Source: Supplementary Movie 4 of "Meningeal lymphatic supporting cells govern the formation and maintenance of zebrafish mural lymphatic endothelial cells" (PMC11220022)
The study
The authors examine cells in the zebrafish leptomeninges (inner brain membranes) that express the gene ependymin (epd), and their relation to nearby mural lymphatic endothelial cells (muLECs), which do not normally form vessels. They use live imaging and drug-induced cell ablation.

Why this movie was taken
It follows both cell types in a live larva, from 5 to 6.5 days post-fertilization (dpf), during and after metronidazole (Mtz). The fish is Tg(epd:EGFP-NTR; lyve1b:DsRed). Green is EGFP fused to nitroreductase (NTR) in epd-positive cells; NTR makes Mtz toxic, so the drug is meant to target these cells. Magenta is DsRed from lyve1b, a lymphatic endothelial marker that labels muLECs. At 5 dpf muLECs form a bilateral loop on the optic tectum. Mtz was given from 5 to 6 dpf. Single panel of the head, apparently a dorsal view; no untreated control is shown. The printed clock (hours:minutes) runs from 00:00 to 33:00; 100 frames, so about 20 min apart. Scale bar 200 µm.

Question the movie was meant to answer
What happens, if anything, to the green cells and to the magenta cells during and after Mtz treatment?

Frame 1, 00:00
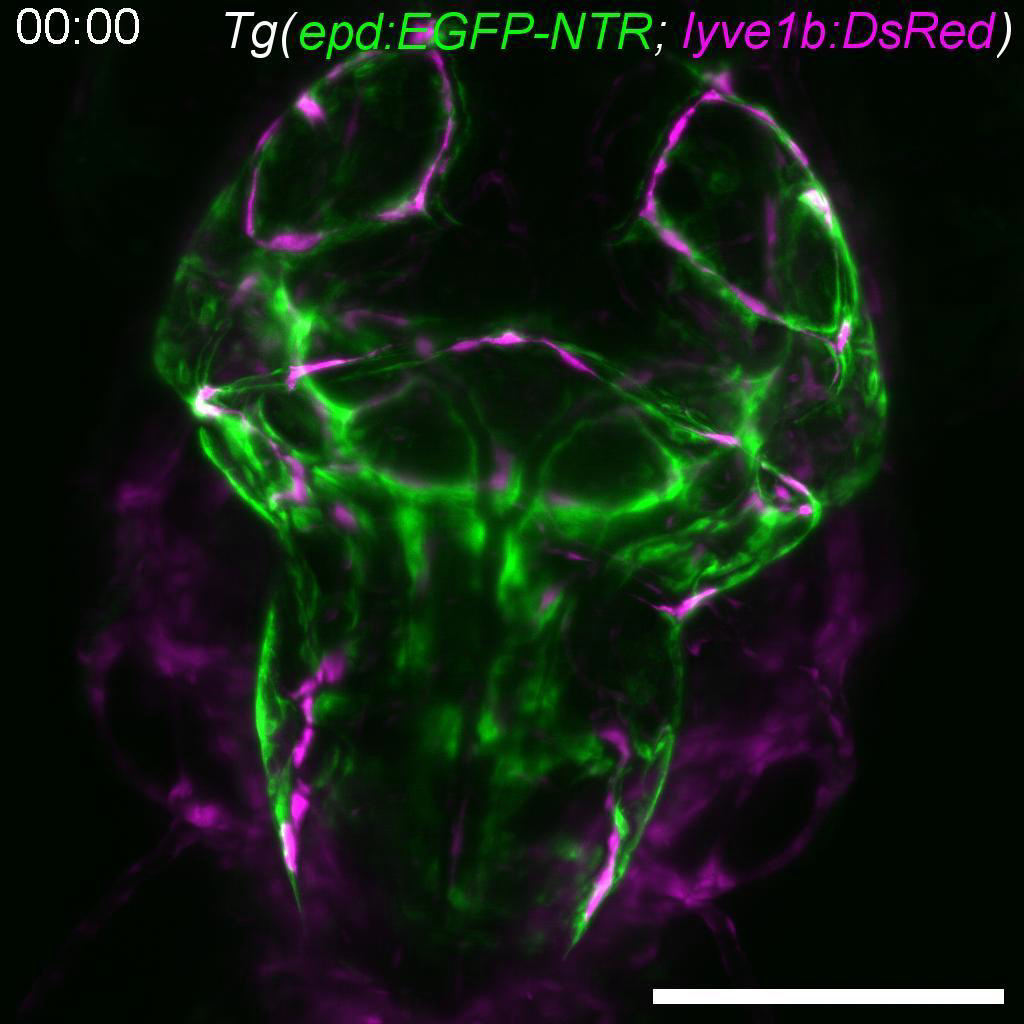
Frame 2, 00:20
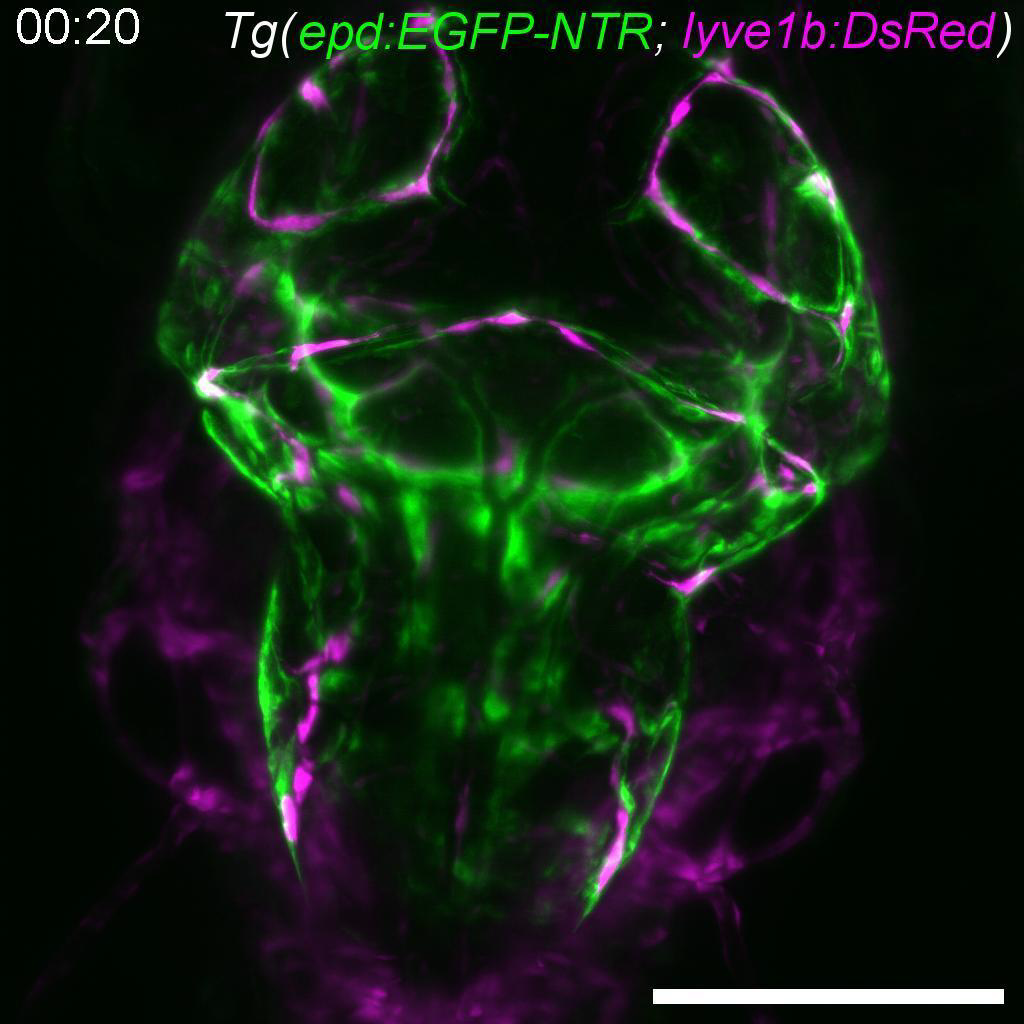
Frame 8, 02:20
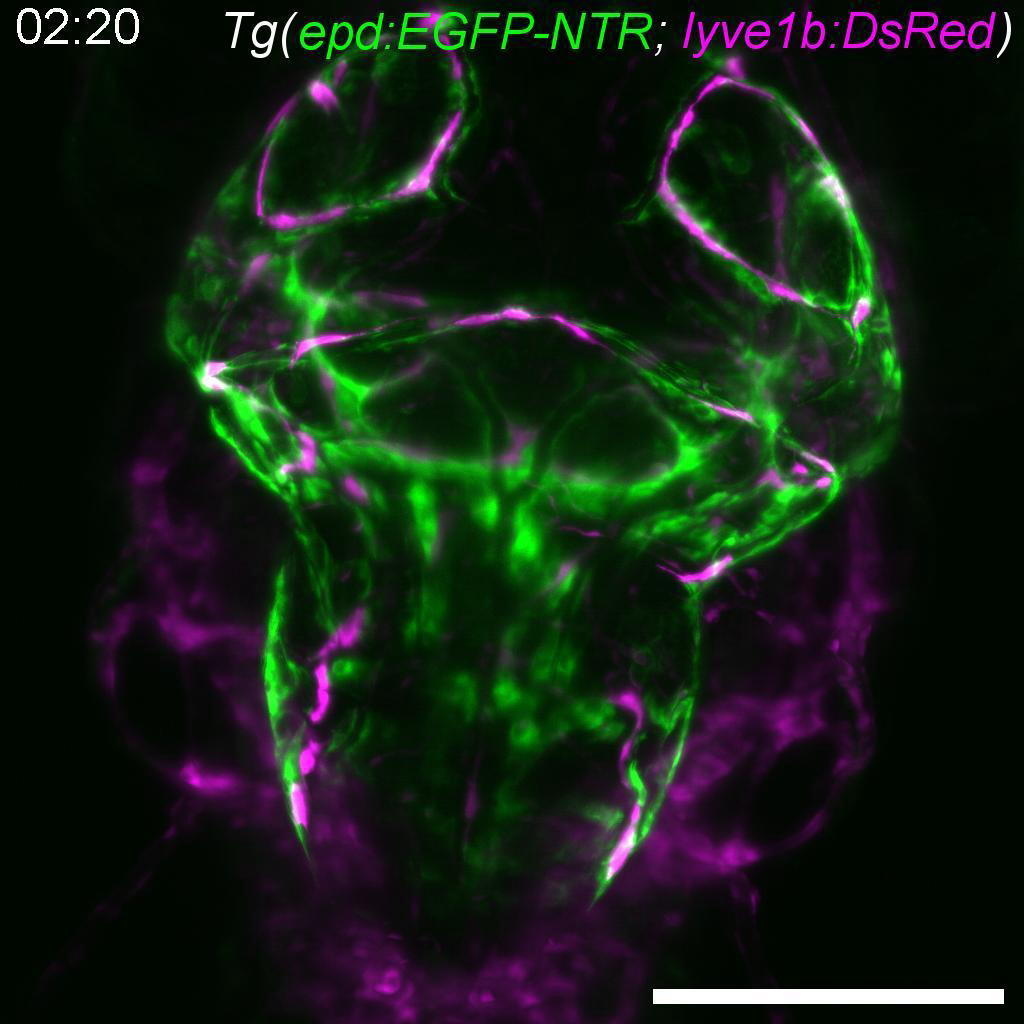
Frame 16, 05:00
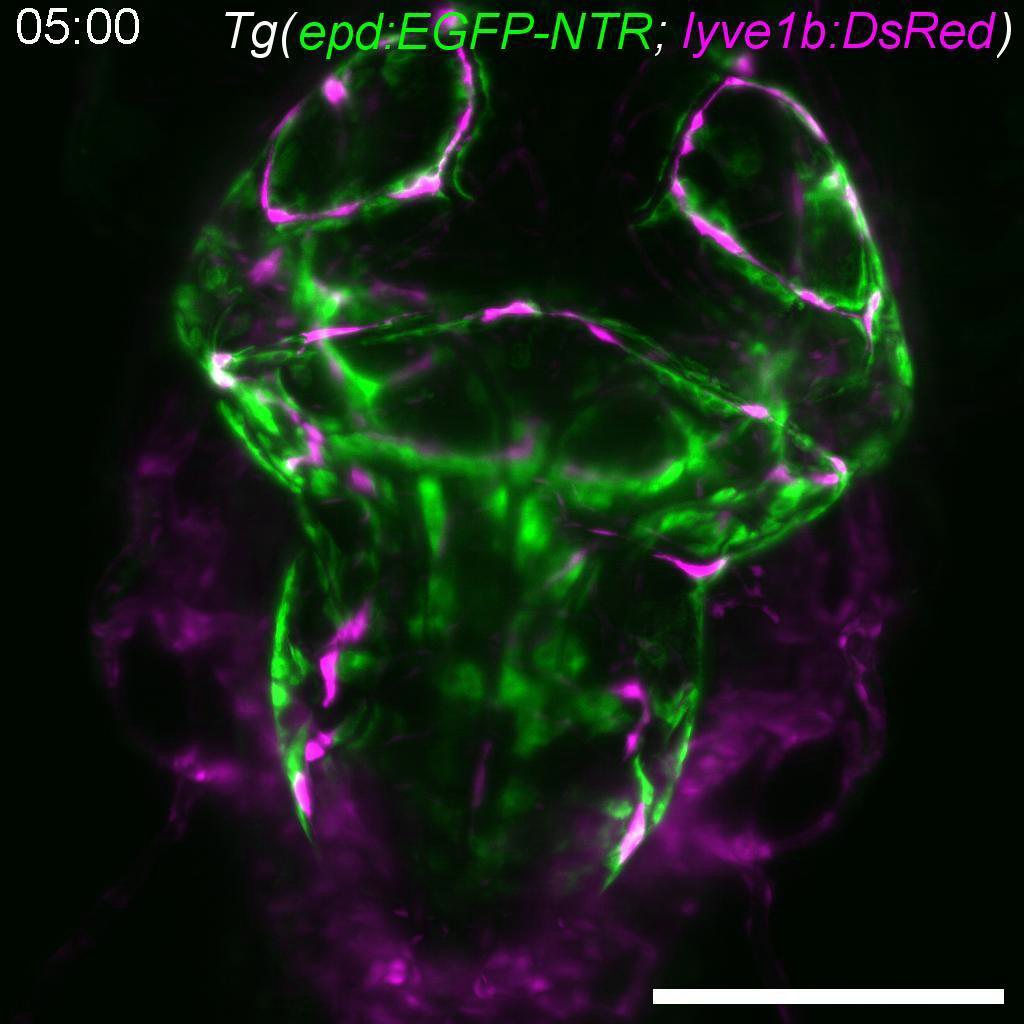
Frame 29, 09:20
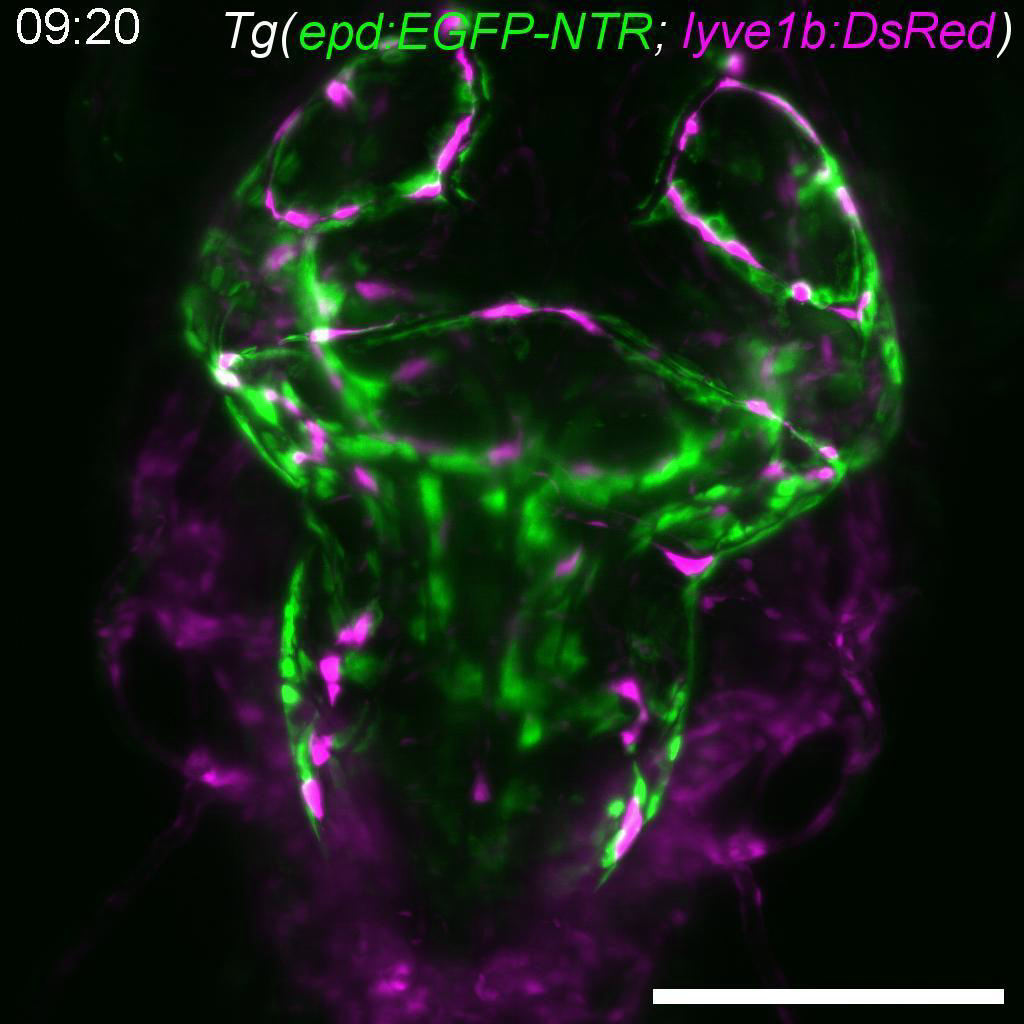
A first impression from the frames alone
MuLECs begin to shorten before their epd neighbours show clear injury. My notes measured one hindmost muLEC at about 57 µm at 00:00, 47 µm at 02:20 and 37 µm at 05:00. The adjacent epd strand becomes clearly lumpy only from about 04:00, and total epd signal falls only after about 14:40. If muLECs only reacted to missing epd cells, they should change later. They may instead sense loss of tension, adhesion or a short-lived signal from stressed but living epd cells. Direct drug effects, handling or ordinary remodelling could look the same, and only one cell was timed closely.

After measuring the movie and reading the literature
Early cell shortening seen, but no clear lead
A few brain lymphatic cells look shorter in the first five hours of drug treatment, but part of this comes from the head shifting in its mount and the supporting cells change shape at about the same time, so this one movie does not show that the lymphatic cells react first.

The decisive tests cannot be run: this is one treated fish, with no pre-drug frames, no matched control movie, no z-stack and no injury sensor. What follows concerns this fish only.

Mural lymphatic endothelial cells (muLECs) lie along strands of epd cells and round up when those cells are killed. The first reader proposed that muLECs shorten before epd cells show clear injury.

The one timed measurement is correct. The right hindmost muLEC falls from 56.6 µm to 48.3 at 2:20 and 38.7 at 5:00, widening at constant area. But the head jumps about 26 px in the first 40 minutes, and the epd span beside this cell shrinks as well, from 75.6 to 59.6 µm by 5:00. Against local rulers the cell's own loss is about 7-10% at 2:20 and 12-25% at 5:00. Tilt and true retraction of the strand cannot be told apart in a projection.

Is it general? Of 46 tracked spots, 4 were more than 15% shorter by frame 9 and 7 by frame 17, against 3 and 2 that were longer. This test finds only 17 of 46 at frame 60, when rounding is obvious by eye, so early shortening in others may be missed. I therefore claim neither that it is common nor that it is absent.

Does it lead? At a 15% threshold the muLEC changed first at 8 spots and epd first at 8, with 1 tie; at 10% it was 12 to 9, at 20% 3 to 9. A roundness index over whole regions starts together in hindbrain muLEC and epd (frames 10 and 11) and reaches half-change earlier in epd (15 versus 28); in the front, epd leads. DsRed vessels outside the brain stay flat. These results do not establish a muLEC lead.

Evidence on the reader's side remains. The outer epd strand next to the timed cell beads clearly only from 5:00, when the muLEC is near its plateau. Yet a deep epd cell beside it condenses by frame 11, and falling GFP is a late clock for damage.

The paper reports muLEC collapse 'along with' ablation and shows it at endpoints with controls (Fig. 5, Supplementary Figs. 7 and 10). It gives no onset order in what I read. The part that holds up here is the beginning of that reported collapse. The remaining idea, that a minority of muLECs respond to stressed but living epd cells, is untested; cause and mechanism are not addressed by this movie.

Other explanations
1. Some muLECs respond to stressed but living epd cells before visible epd change: about 15%. For: right outer strand intact until f16; 12 versus 9 at the loosest threshold. Against: deep epd cell changes by f11; 8 versus 8 and 3 versus 9 at stricter thresholds; epd half-change first. No injury sensor, so hidden epd damage cannot be excluded.
2. Only movement or tilt: about 10%. For: checks. Against: constant area, falling aspect, residual after local ruler.
3. Direct Mtz, light, handling or ordinary remodelling: about 10%. For: no pre-drug baseline or untreated fish of this age in any movie. Against: NTR-negative Mtz and DMSO larvae have elongated loops at 6 dpf (Fig. 5b,c), which does not exclude a transient effect.
4. Display change: DsRed mean rises 16.9 to 20 over 9 frames, which would lengthen a thresholded cell; unlikely.

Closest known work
PMC11220022 (source, opened): nearest. Same muLEC collapse after epd-cell ablation, in the same movie; what it does not give is onset order, and my counts do not establish one. PMC9042226 (opened): mural-cell NTR/Mtz ablation impairs trunk lymphatic migration; different cells, no early shape timing in the passages read. PMC7644104 (not opened; abstract start): perivascular fibroblasts and vessel stability. PMC6255103 (not opened): review of bystander effects in enzyme/prodrug therapy.

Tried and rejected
Tests the claim needs that cannot be run here: pre-drug baseline, untreated and NTR-negative siblings over the same hours, z-stack, epd injury sensor. Threshold segment tracker: dropped as evidence because it shows no median shortening even at f30 (n=18), where muLECs are visibly thicker and rounder. Windowed tracker: kept with its limit (17 of 46 detected at f60). Left hindmost cell: the threshold segment is 24-27 µm from f5 to f30, but it merged with its neighbour before f5 and my direct measurements failed, so it is only weak evidence. Affine fit of epd landmarks gave 3-5% compression along the body axis, too little alone; a local ruler was used. Checks gave no roundness result; repeated as a check. Movie 1 not opened (18-24 somites, 180 min; long before 54-56 hpf muLEC sprouting).

